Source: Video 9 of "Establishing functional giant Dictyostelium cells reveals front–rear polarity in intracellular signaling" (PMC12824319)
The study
The authors enlarge Dictyostelium discoideum amoebae by partly blocking cytokinesis (10 µM blebbistatin plus shaking culture), giving multinucleated cells large enough to image signalling inside one cell.

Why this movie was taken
It belongs to the local stimulation experiments. Wild-type AX2 cells expressing Flamindo2-RFP, starved about 8 h in buffer, received 10 µM cAMP from a glass needle on a micromanipulator. Flamindo2 dims when cAMP rises; the red protein does not respond to cAMP and corrects for probe amount and cell shape. Left: one giant cell cropped from the field, as the RFP/Flamindo2 ratio in false colour (a higher ratio means more cAMP; no colour key is shown, so which colours mean high is unsure). Right: cell outlines accumulated over time, purple for early and red for late. Confocal, 40× objective, one frame per 5 s, 0 to 185 s. The bar is probably 50 µm, as in the matching figure. The needle is not evident in the two frames seen.

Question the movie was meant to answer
Where and when does cAMP change inside the cell after local stimulation, and how does this relate to the cell's movement?

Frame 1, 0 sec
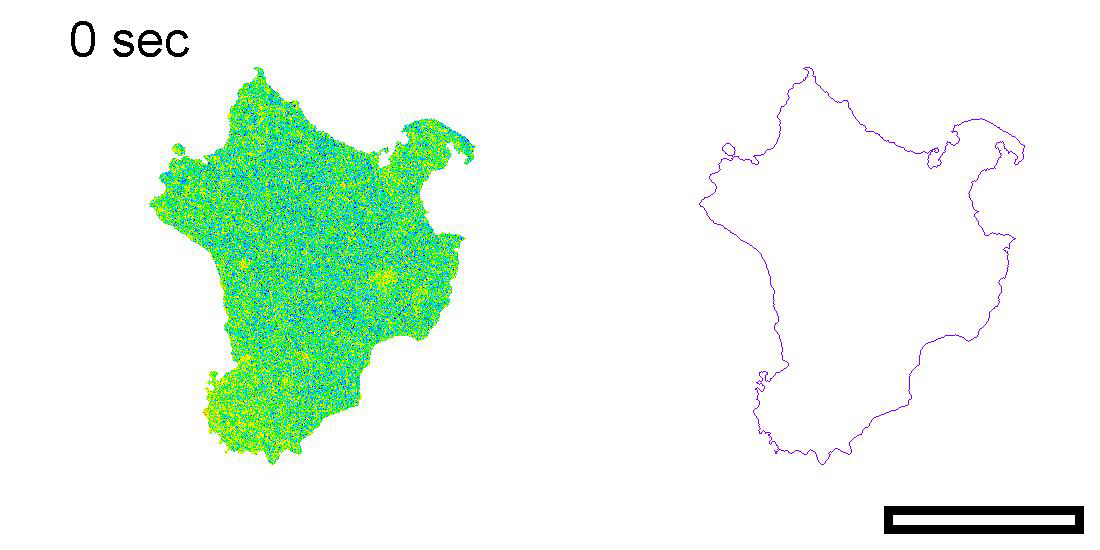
This is one giant Dictyostelium cell, about 100 µm long if the bar is 50 µm, with many nuclei probably sharing one cytoplasm. After hours of starvation, amoebae normally use extracellular cAMP as an attractant and a relay signal. Surface receptors (mainly cAR1) act through G proteins to drive actin protrusion toward the source and to activate the adenylyl cyclase ACA. The new cAMP is partly secreted to neighbours, while the phosphodiesterase RegA degrades it inside. Flamindo2 reports this internal cAMP, and more weakly cGMP (PMC6345914). In a normal 10 µm amoeba, diffusion would even out cAMP within about a second; here, crossing the cell should take tens of seconds, so 5 s sampling could reveal whether a local stimulus raises cAMP locally, as a travelling wave or everywhere at once.

The uncropped view of the same field (Supplementary Video 8) marks the needle tip about 70 µm outside this crop's nearest edge, beyond the lower lobe; when cAMP starts to flow is not shown. At 0 s the cell shows no steep cAMP gradient, although the needle-facing lower lobe and a few small interior patches differ modestly from the body, perhaps from real cAMP differences or from thin cytoplasm and organelles that exclude the probe. The two big concave edges are not free: neighbouring amoebae press against them, so they need not reflect cortical tension. Several lobes without one dominant front suggest competing protrusions, but a single outline cannot show which are advancing.

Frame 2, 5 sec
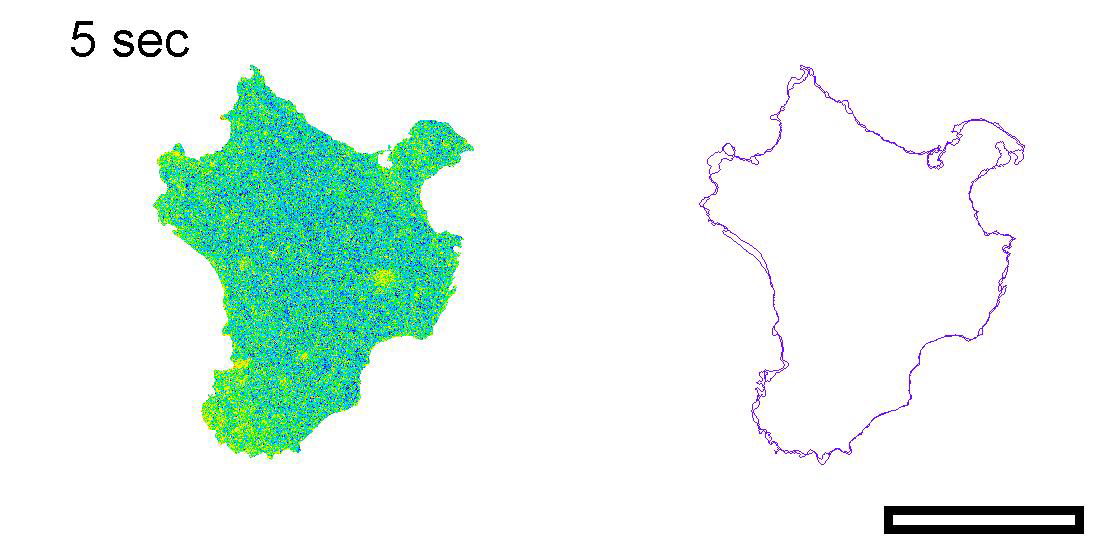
The cell's cAMP readout shifts slightly the same way through most of the body, with no hot spot or travelling front, so nothing yet looks like a response to a local source. Cells closer to the needle shift much less in the uncropped view, so a change of focus or lamp over the whole field is an unlikely cause. If this is real, synthesis and breakdown must have changed over a wide area at once, because cAMP diffusing from one point could hardly cross this cell in 5 s. Without a colour key its sign is uncertain.

The interior patch near one flank stays in place. Free cAMP in a spot a few micrometres wide should spread away in well under a second, so this patch probably marks an organelle or probe-poor cytoplasm rather than a cAMP store.

The cell has not committed to a direction: its outlines nearly coincide. The concave left flank draws in by 1–2 µm where a neighbouring cell abuts it, and a notch in the hooked lobe fills in, probably ordinary local edge movement.

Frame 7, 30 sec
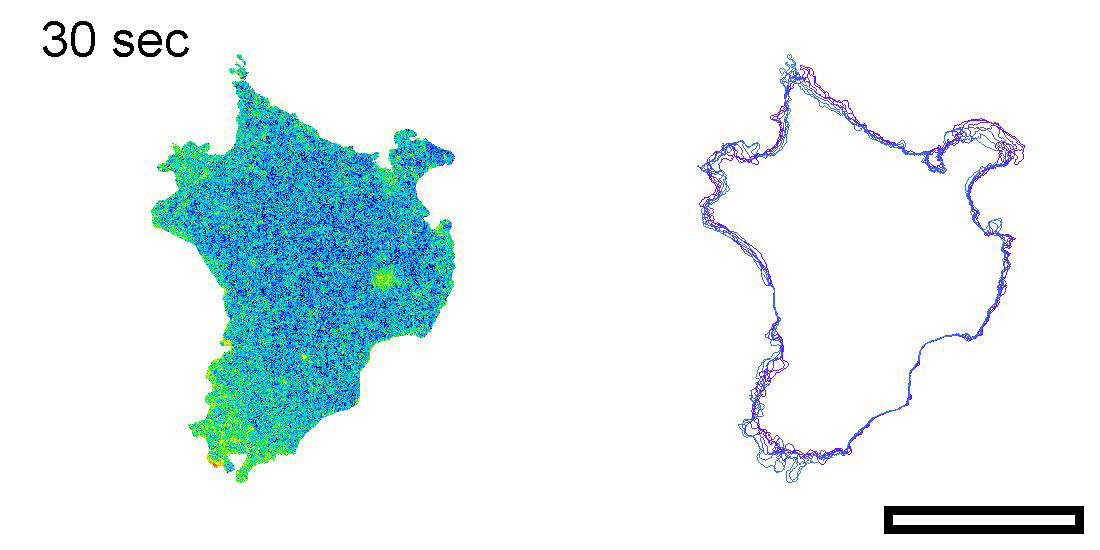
The cell's cAMP readout keeps drifting the same way, step by step over 25 s, so the earlier shift was not a one-frame fluctuation. The change spreads through the main body and hooked lobe without a moving front, while the lower lobe, which faces the needle about 70 µm away, falls less and stays higher. If warm tones mean a high ratio, as is usual, cAMP is slowly falling, perhaps because RegA breakdown and secretion outpace ACA synthesis. Bleaching alone is an unlikely cause, because cells nearer the needle in the uncropped view change much less than this cell and others far from it. A real excess in the lobe should spread over 30 µm within seconds if diffusion is free, so it would need sustained local synthesis, perhaps driven by needle cAMP; thin, probe-poor cytoplasm is an alternative.

That lobe now pushes out several small projections, about 5 µm, toward neighbouring cells, while the hooked lobe draws back by a similar amount. The upper horn, on the far side from the needle, also lengthens by a few micrometres, so protrusion is not yet confined to the needle side. No whole-cell cAMP surge accompanies these movements; in ordinary amoebae, receptor–Ras signalling can drive actin without one.

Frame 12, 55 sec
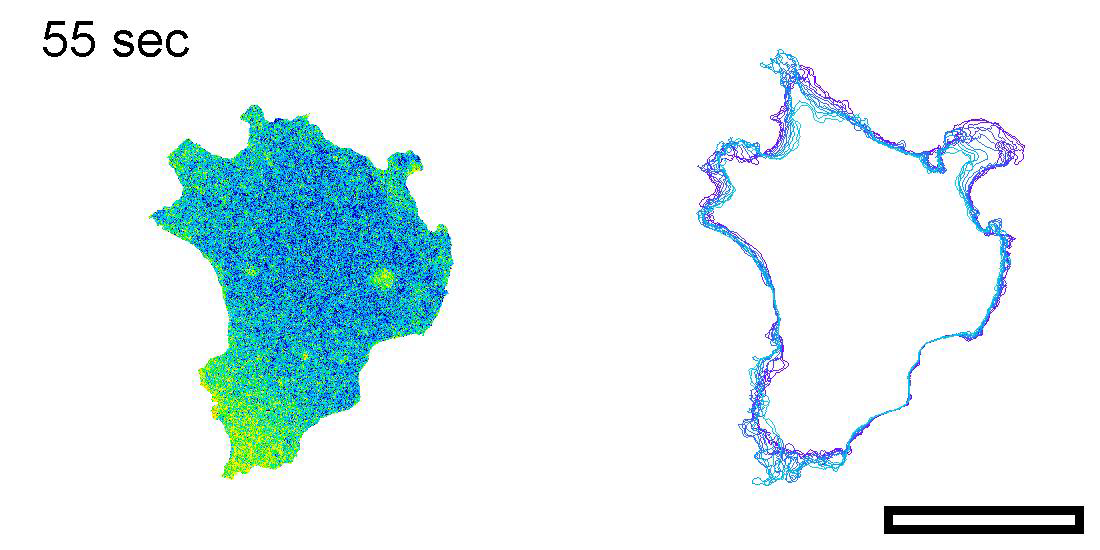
The cell's cAMP readout is splitting into two zones. The lower lobe no longer merely lags, as I described it at 30 s: its ratio climbs over 25 s and spreads inward as a graded zone of about 20–30 µm, while the main body stays low. If warm tones mean high cAMP, this is a local rise on the side that faces the needle, about 70 µm away. Since nothing walls off the cytoplasm and free diffusion should flatten such a gradient in seconds, ACA must probably keep making cAMP here while RegA degrades it beyond; slower diffusion would help, as measured in heart cells (about 32 µm²/s, PMC4872880). Neighbouring cells with a similar readout touch the lobe's tip and could add to its signal, but the smooth inward gradient has no cell border across it.

That lobe's separate projections merge into a broader edge with little net advance, consistent with actin filling in a front. The hooked lobe on the far side shrinks steadily. The upper horn drops out of the drawn outline at 50 s, but the uncropped view shows it still extended at 55 s, so it has not recoiled. The cell therefore has a readout gradient toward the needle without a clear polarized shape.

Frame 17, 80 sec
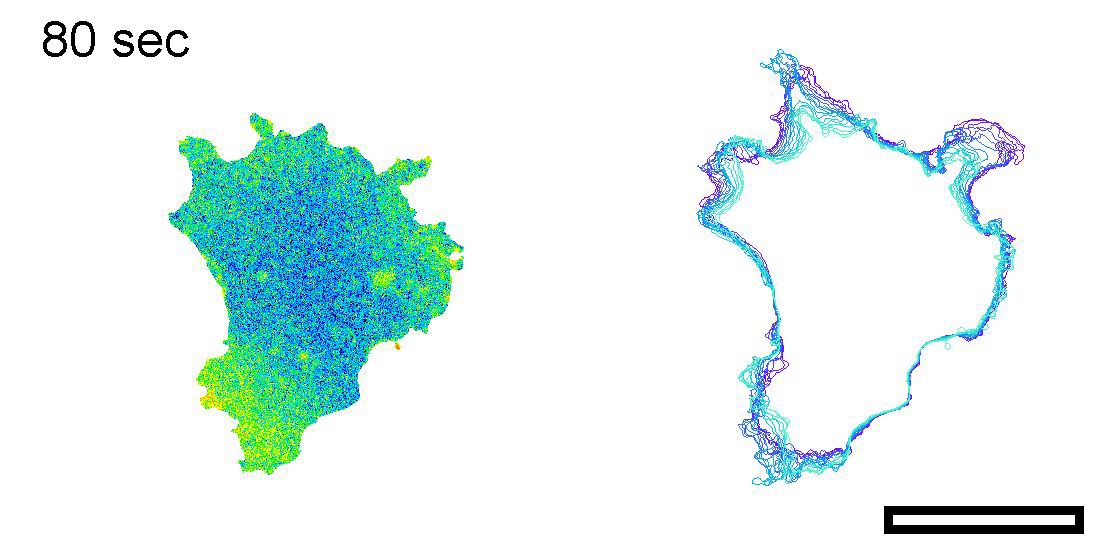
The cell now raises its cAMP readout in more than one place. The lower lobe, facing the needle, stays highest and its elevated zone extends inward, but by 75–80 s a weaker rise also spans the flank beside the interior patch and much of the upper rim, on the side away from the needle, while the centre stays low. If warm tones mean high cAMP, this fits ACA making it at the membrane, most effectively where cytoplasm is thin, with RegA removing it deeper inside. Low signal in thin edges could bias the ratio similarly, though the flank's band reaches roughly 10–15 µm inward.

That flank sprouts small projections from about 60 s, before its readout clearly climbs, so actin may respond first. The upper-left corner withdraws about 5 µm, and the hooked lobe stops shrinking, becoming a narrow finger.

The lower lobe's tip narrows without advancing toward the needle, although neighbours touch it and blur its edge, so my 55 s picture of one filling front now looks too simple: high cAMP does not reliably predict local advance.

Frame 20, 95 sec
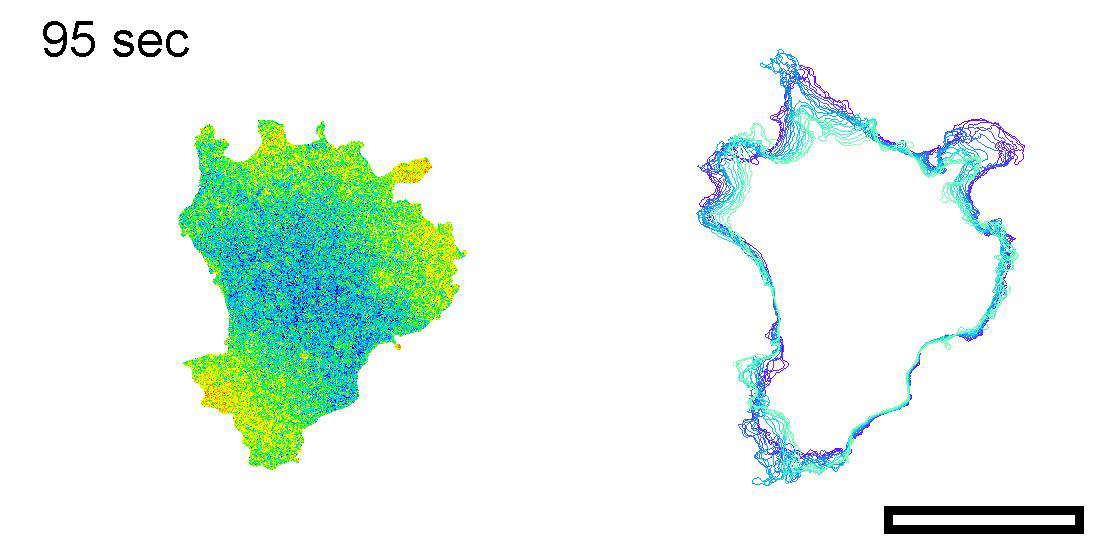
The cell's cAMP response now strengthens from several edges inward at once. The flank rises first and most steadily; the upper rim and finger follow, climbing faster from about 85 s, while the lower lobe intensifies more slowly. If warm tones mean high cAMP, these zones probably have their own active ACA, because low cytoplasm still separates the lower lobe from the flank, which argues against one internal wave spreading from the lobe. The flank and rim face away from the needle, so its cAMP reaching the nearest membrane first cannot alone explain this order. Extracellular cAMP secreted by this cell or others could recruit receptors around the perimeter; the movie cannot say which. Thinning of the edges remains possible, but the flank changes across about 20 µm with little outline movement.

The interior patch changes little as the surrounding cytoplasm rises toward it, supporting an organelle or probe-poor spot.

The flank stays ragged with small projections, and the lower lobe's outer corner advances about 3–4 µm, though a neighbouring cell touches that corner. The finger rises without advancing and the upper-left corner keeps withdrawing, so cAMP and protrusion remain only partly coupled.

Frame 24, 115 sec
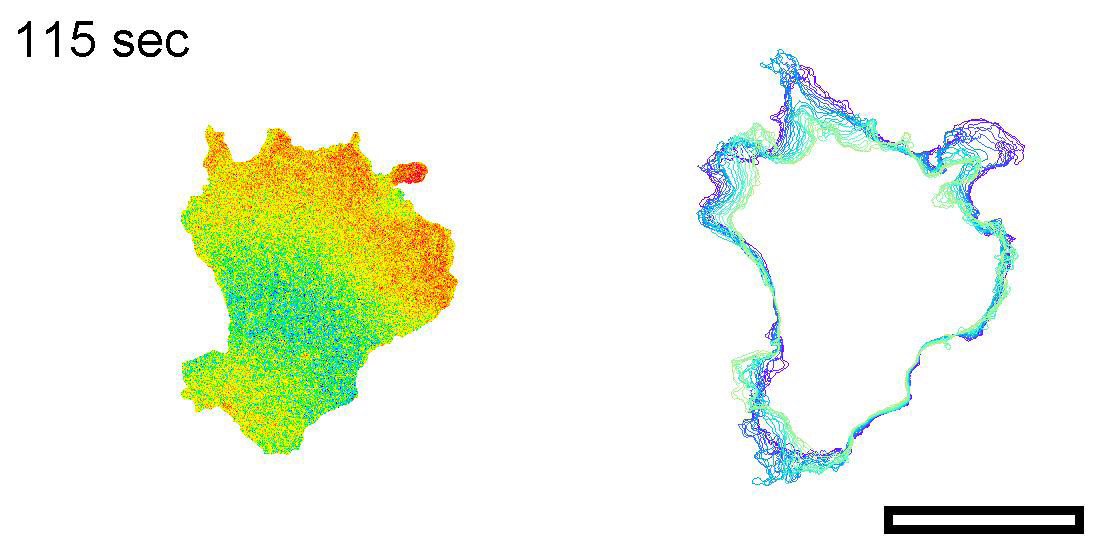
The cell now mounts its first large cAMP surge, concentrated along the upper rim, finger and flank, the side turned away from the needle. These zones merge into one arc, and the rise extends about 20 µm inward over 20 s, lifting even the low centre. If warm tones mean high cAMP, this probably reflects ACA activating strongly across that side, with diffusion carrying cAMP inward while RegA limits its reach. Since free diffusion should cross that distance faster, the advancing boundary probably reflects growing synthesis, or recruitment of more membrane, rather than a single released pulse.

The lower lobe loses its lead: its readout stays level while the opposite side climbs. This reverses the gradient, which had pointed toward the needle. In the uncropped view another large cell far from the needle also starts to rise, from its edge on this cell's side, while cells close to the needle do not. Cell-to-cell relay of secreted cAMP could therefore drive the surge, with needle-exposed membrane perhaps adapted. The finger reads highest, but a cell process with a different readout lies across its base, so it may be poorly connected to the body or cut off from it.

Movement does not follow the surge: the flank barely moves, the upper-left corner has almost stopped withdrawing, and the lower lobe's tip draws back about 3 µm.

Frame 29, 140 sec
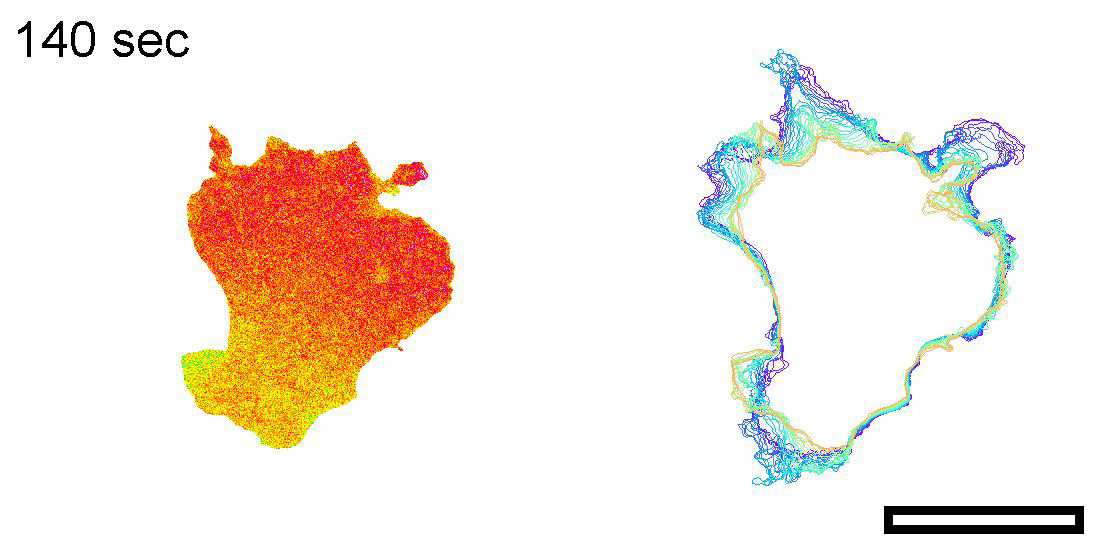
The cell's cAMP surge now becomes cell-wide, sweeping from the upper rim and flank through the centre to the lower lobe, that is, toward the needle. The high zone crosses the body at about 2.2 µm/s and reaches the lower lobe by about 130 s. Because the upper side climbs as well, diffusion is not merely redistributing a fixed pulse. ACA is probably still outpacing RegA, with activation perhaps relayed along the membrane by extracellular cAMP; diffusion from a growing source could look similar. The limit I assigned to RegA at 115 s was only temporary. The lower lobe, the early leader, now lags. Its outer corner looks lowest, but in the uncropped view a sharp border separates this strip from the body, so it is probably an overlapping neighbour.

The apparent neck to the finger also reads low because a neighbouring process lies there, so it says little about thin cytoplasm. The interior patch now falls slightly below its surroundings, as a probe-poor organelle would.

No single front forms: the flank loses most of its small projections, the upper-left side draws in by only 1–2 µm and ends in a narrow stalk, and the lower lobe barely moves. Cortical contraction may contribute while cAMP is high, but the movie does not report it.

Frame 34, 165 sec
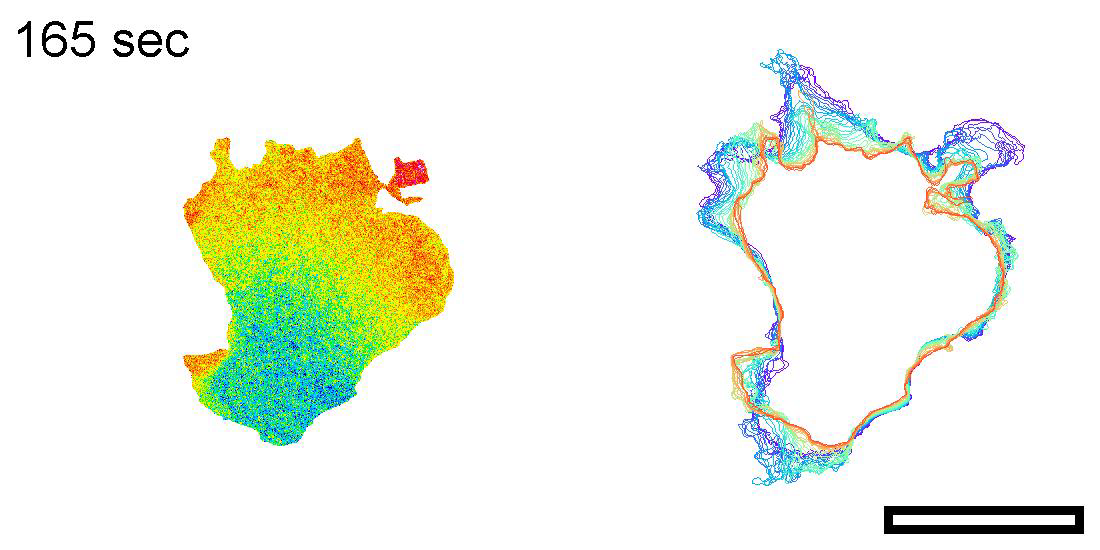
The cell now ends its cAMP surge, and the lower lobe, facing the needle, is the first part to fall. After little change to 145 s, the drop starts there by 150–155 s and accelerates, its boundary moving up and away from the needle at about 2.4 µm/s. If warm tones mean high cAMP, ACA has probably shut off while RegA and secretion clear cAMP; in other work, receptor adaptation inactivates ACA and RegA is switched back on (PMC10865387). The upper side falls too, so this is net loss rather than redistribution; diffusion into the depleted lobe may help spread it.

The decline thus runs opposite to the surge: the centre, which rose last, falls before the flank and upper rim, so time since onset alone does not set the order. Stronger adaptation or breakdown on the needle side would fit, but is a guess. The finger stays highest, fitting a part that is poorly connected or separate. The outer corner of the lower lobe and the upper-left margin also stay high, but the uncropped view shows them as one sharp-bordered strip of a neighbouring cell along the left flank, whose own readout peaks later.

The body outline barely moves. The thin fibre seen at 145–150 s where the upper horn had been is the horn itself, partly picked up by the outline; it is still present afterwards in the uncropped view.

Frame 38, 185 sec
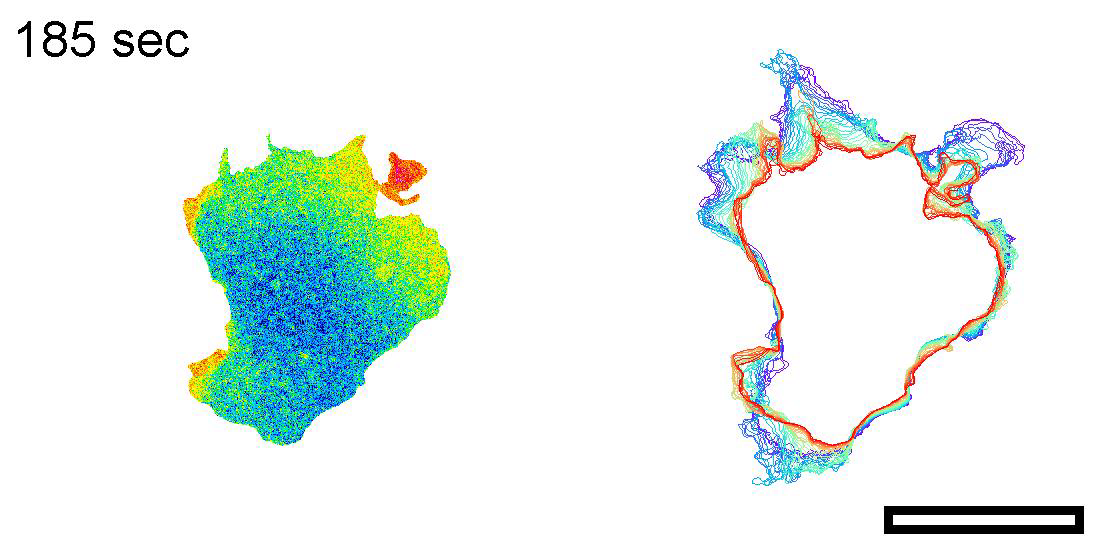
The cell's cAMP decline now becomes almost cell-wide. Low readout spreads from the lower lobe through the centre and fastest up the left side, at roughly 1.5 µm/s, while the flank and upper-right rim, farthest from the needle, fall later. If warm tones mean high cAMP, RegA and secretion are probably outpacing ACA almost everywhere, with adaptation perhaps shutting synthesis off last on the far side. Another large cell far from the needle, which had surged after this one, is falling too, so the whole pulse behaves like a relayed wave passing through; cells close to the needle showed no such pulse.

The finger falls only slightly, fitting a poorly connected or separate piece; its absence at 180 s is an outlining failure. The warm patches at the lower lobe's outer corner and the upper-left margin belong to the neighbouring cell along the left flank, which stays high while this cell falls. The interior patch again exceeds its surroundings slightly, supporting a fixed organelle.

The upper projections thin to spikes, probably retraction fibres. The cell ends more compact, with no dominant front, and its needle-side edge is still about 70 µm from the tip, so this surge produced no clear whole-cell migration within 185 s.

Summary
Starved Dictyostelium cells detect extracellular cAMP through cAR1, which drives actin and activates ACA to make internal cAMP. RegA and secretion then remove it. Flamindo2 reports the internal pool; I assume warm tones mean high cAMP. The uncropped view of this field (Supplementary Video 8) marks the needle tip about 70 µm beyond the lower lobe.

In this giant cell, cAMP was nearly even at 0 s and sank by 30 s. It rose in the needle-facing lower lobe by 55 s, then along the far flank and upper rim by 75–95 s, while the centre stayed low. A much larger surge grew from the side away from the needle, crossed toward the needle at about 2.2 µm/s, and stayed high to about 145 s. The decline began in the lower lobe by 150–155 s and ran the opposite way at about 2.4 µm/s, with the flank and upper-right rim lagging. ACA activation followed by adaptation and breakdown probably explains this rise and fall. Meanwhile, the upper-left corner and lower tip withdrew, and the cell became somewhat more compact without forming a dominant front.

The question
The movie answers partly. Internal cAMP rose first, weakly, in the lobe facing the needle (30–55 s), but the main surge started on the opposite side (85–115 s), became cell-wide (115–140 s) and ended first on the needle side (150–185 s). High cAMP did not predict advance: the upper-left corner withdrew mainly from 55 to 100 s, the lower lobe barely advanced while it led, and during the surge the edges hardly moved. The cell did not migrate toward the needle; its nearest edge stayed about 70 µm away. Other cells far from the needle surged after this one, while cells within roughly 100 µm did not, so a relayed wave of secreted cAMP could explain the surge as well as a direct response to the needle. The onset of cAMP release is not shown, and the missing colour key leaves the sign of every change an assumption.

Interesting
1. The cell holds internal cAMP gradients for tens of seconds, and its rise and fall travel in opposite directions. The early lobe gradient and the early fall there could mean that needle cAMP first activates and then adapts the nearest membrane. I am confident of the directions, less of the cause. A needle moved to the other side, or a buffer-filled one, would test it.

2. The cell's flank becomes ragged at about 60 s, before its cAMP climbs, and smooths by 120–140 s near the surge's peak; the upper rim keeps its spikes. Contraction or lost actin protrusions, like the cringe response of ordinary amoebae, could cause the smoothing. The timing is clear, but its link to cAMP is a guess. Imaging actin and myosin II with Flamindo2, in control and ACA-null giants, would test it.

3. The cell's cAMP dips before rising, so the surge might belong to a population oscillation, which in aggregating cells repeats about every 6 min (PMC10865387). Confidence is moderate: distant cells dip and surge in turn while cells near the needle change less, which bleaching would not produce. Longer recordings would show whether it repeats.

